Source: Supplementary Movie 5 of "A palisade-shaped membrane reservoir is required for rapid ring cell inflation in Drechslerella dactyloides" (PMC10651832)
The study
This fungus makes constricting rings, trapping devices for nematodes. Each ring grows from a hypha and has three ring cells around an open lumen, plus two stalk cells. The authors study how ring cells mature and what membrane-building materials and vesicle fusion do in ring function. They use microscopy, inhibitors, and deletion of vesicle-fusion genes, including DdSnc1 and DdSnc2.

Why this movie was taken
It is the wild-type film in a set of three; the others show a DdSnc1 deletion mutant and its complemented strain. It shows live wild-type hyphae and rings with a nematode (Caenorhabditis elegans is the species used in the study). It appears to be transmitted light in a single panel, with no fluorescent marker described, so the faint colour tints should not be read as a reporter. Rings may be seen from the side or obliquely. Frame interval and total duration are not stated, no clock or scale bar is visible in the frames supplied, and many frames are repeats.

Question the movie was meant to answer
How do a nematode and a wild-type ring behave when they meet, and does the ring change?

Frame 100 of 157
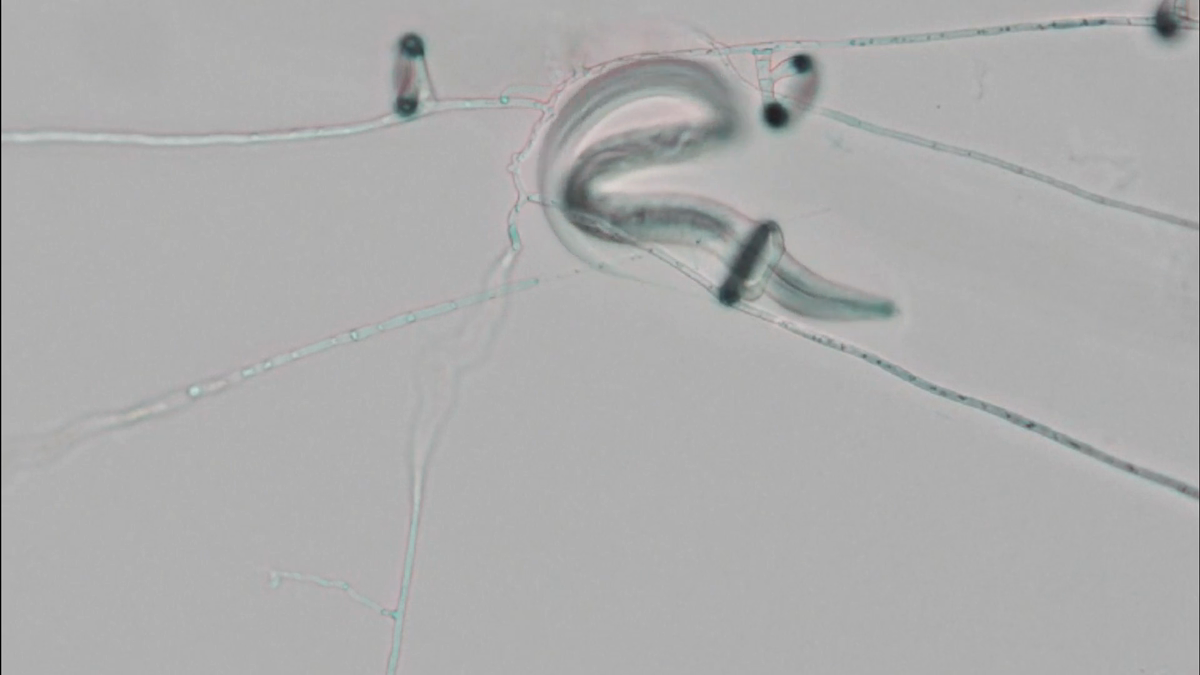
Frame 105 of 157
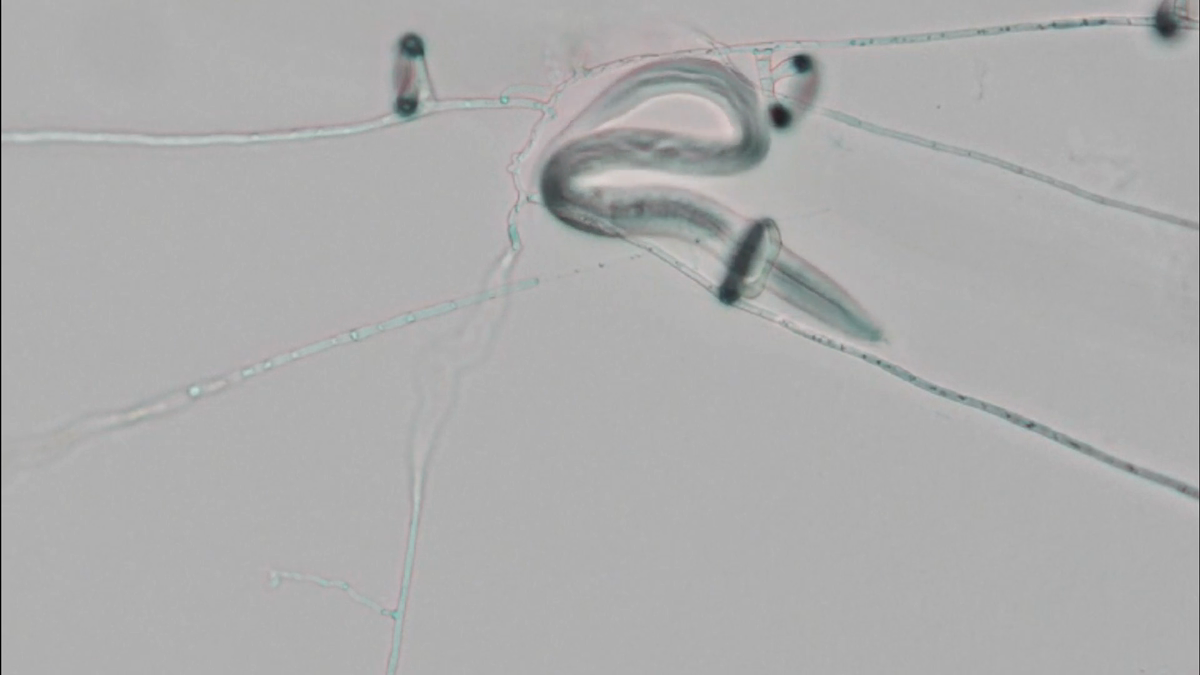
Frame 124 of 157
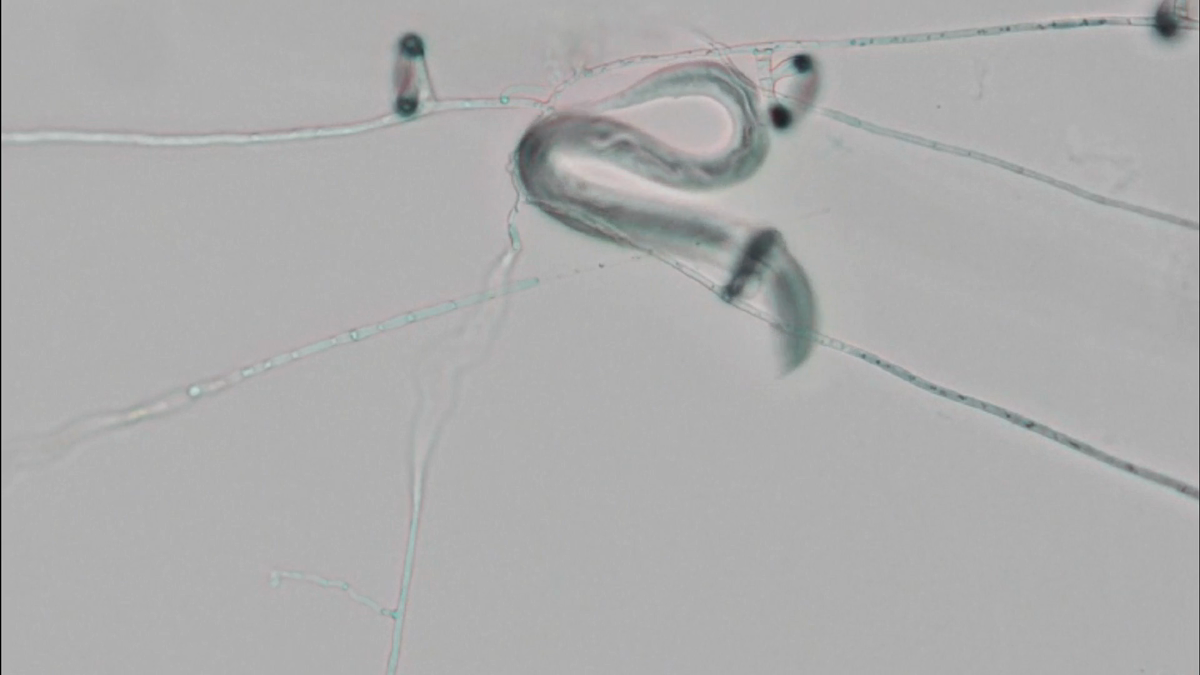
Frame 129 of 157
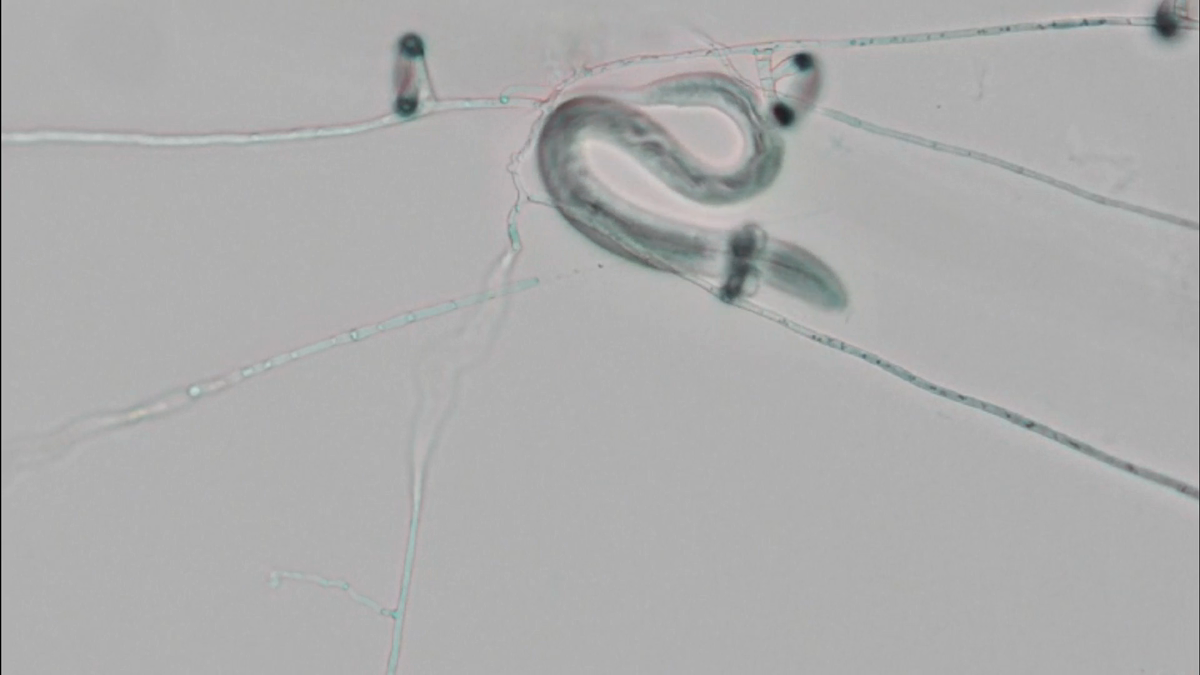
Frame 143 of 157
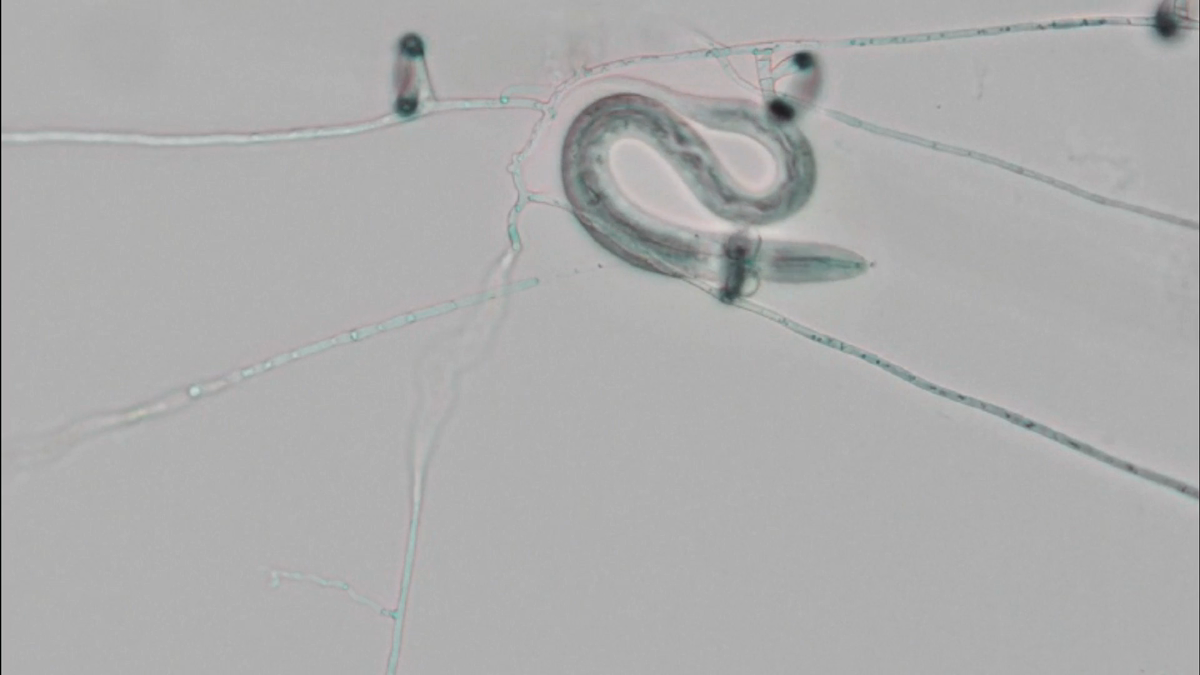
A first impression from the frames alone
Neck appears to slip backward as the ring closes. Seen: across 123-129 the head beyond the ring looks shorter, and the dark transverse mark (probable rear bulb of the pharynx) lies farther behind the ring. By rough tracing the two changes are similar in size and opposite in sign, as for real sliding. The trunk behind the ring also straightens at 124. Inference: swelling against a head that tapers forward could squeeze it toward the wider trunk side, or the worm may have reversed at that moment. A ring that fires late on a tapered part might then risk ejecting its prey. Head tilt could account for part of the shortening.

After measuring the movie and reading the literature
Worm's neck slides back while ring closes
In this one capture, about half a body width of the worm's neck slid back out of the fungal ring as it tightened and was then held; whether the worm pulled back or the ring pushed it could not be settled.

The two tests that would settle the cause, 3D tracking and immobilised worms, cannot be run on these films. What can be measured is position.

A nematode pushes its neck through a wild-type ring and is caught. In this single event the neck shifts back as the ring closes. Between frames 123 and 129 the rear pharyngeal bulb goes from 128±5 to 155±5 pixels behind the ring, and the snout from 145±6 to 127±6 in front. The share of the neck in front falls from 0.53 to 0.45, about 3.7 times the combined tracing error, and then stays. A wall granule moves by a similar amount. The camera does not drift. Some results limit this: the snout side is not shorter at 124, it regains 10 pixels later with the ring shut, and a fraction of 0.45 also occurs earlier with the ring open.

Cause is inferred. I favour a worm already backing up that was gripped mid-retreat, at about even odds. The fraction fell from 0.574 to 0.532 before visible swelling, but that is under two errors and nearly flat from 114 to 123. The largest step coincides with swelling, so a push by the ring remains possible.

Across four closures in three films, two show clear backward movement, both on the neck. In Movie 1's first ring the worm advances, then retreats from 168 to 187 pixels, mostly during swelling; this does not support retreat before swelling. On Movie 1's second ring, around the trunk, landmarks on both sides move away, with no net slide, so closure also displaces tissue locally. Movie 7 is equivocal. No ring closes in Movies 4 and 6.

The paper shows this film as Fig. 4j, with a longer head at Entry than at Capture, unmarked. I also looked at Fig. 1 and searched the text, Supplementary Information and Peer Review File by keyword, finding no account of sliding. The nearest paper I opened, PMC3614513, already says backing helps C. elegans escape such rings. The original report was not available, so how much is new is uncertain; what I add is a position measured through closure. That a late-firing ring might eject prey is not seen in any event: both neck-caught worms were held.

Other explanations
(1) Swelling squeezes the tapered neck backward as the main cause: about 0.2. For: the largest step is during swelling, and Movie 1's neck ring shows retreat during swelling (2 of 2 neck closures). Against: a possible small retreat before swelling here; no test with a passive worm. The trunk ring in Movie 1 gives outward movement on both sides, which does not test a strongly tapered neck. (2) Local tissue displacement plus stretch, with little true slip: about 0.17. For: a check shows closure pushing landmarks away on both sides by 2.5-10 px; mark-to-snout length is variable; the snout is unshortened at 124. Against: here the snout side is shorter at 129 while the rear is longer, and the fraction stays at 0.45 after the pose recovers. (3) Tilt, defocus or tracing error only: about 0.08. For: the snout at 129 is blunt and soft, and regains 10 px. Against: in-focus frames 143-154 still have 0.45 against 0.53; a second landmark agrees. Remaining 0.05: a mixture or other.

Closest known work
PMC3614513 (opened, passages) is the nearest: it states that coordinating backing with suppressed head movement increases C. elegans' chance of escaping constricting-ring fungi, citing Maguire 2011. Same: a worm backing in a ring. Different, and what is left as new: measured neck position in a D. dactyloides ring through swelling, showing a shift of about half a body width and then hold. PMC3266163 (Maguire 2011): tried, not in the open collection, so whether it already measures this is unknown. PMC3437330 (review): tried, not available. PMC10651832 (opened): the same movie, no slip measurement found. PMC12205622 (not opened, search abstract only): quiescence after trapping by adhesive-net Arthrobotrys; different trap and response. PMC9769606 and PMC10607529 (not opened, openings only): ring-function genetics, no such result seen there.

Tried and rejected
Dark core edge behind the ring as landmark: rejected, by eye it stays about 25-35 px from the ring while the bulb moves 50 px. Bulb at frame 124: unresolved, replaced by a wall granule. Movie 1 second-ring tracker failed from 613 (correlation 0.52 and lower), replaced by a fixed point and landmarks on both sides; one tail-side point (490_560 pair) lay at the body edge and moved only +2.5 px. Movie 1 frames 85-93: mark tracking failed, not used. Camera drift as cause: excluded. Head width as a tilt test: eye only, not used. Movie 7: head and trunk both move, so neither slip nor its absence is claimed. Movies 2 and 3 not opened. My first draft put reversal at 0.65 and the fraction change at 5 SD; both were too strong and are lowered.

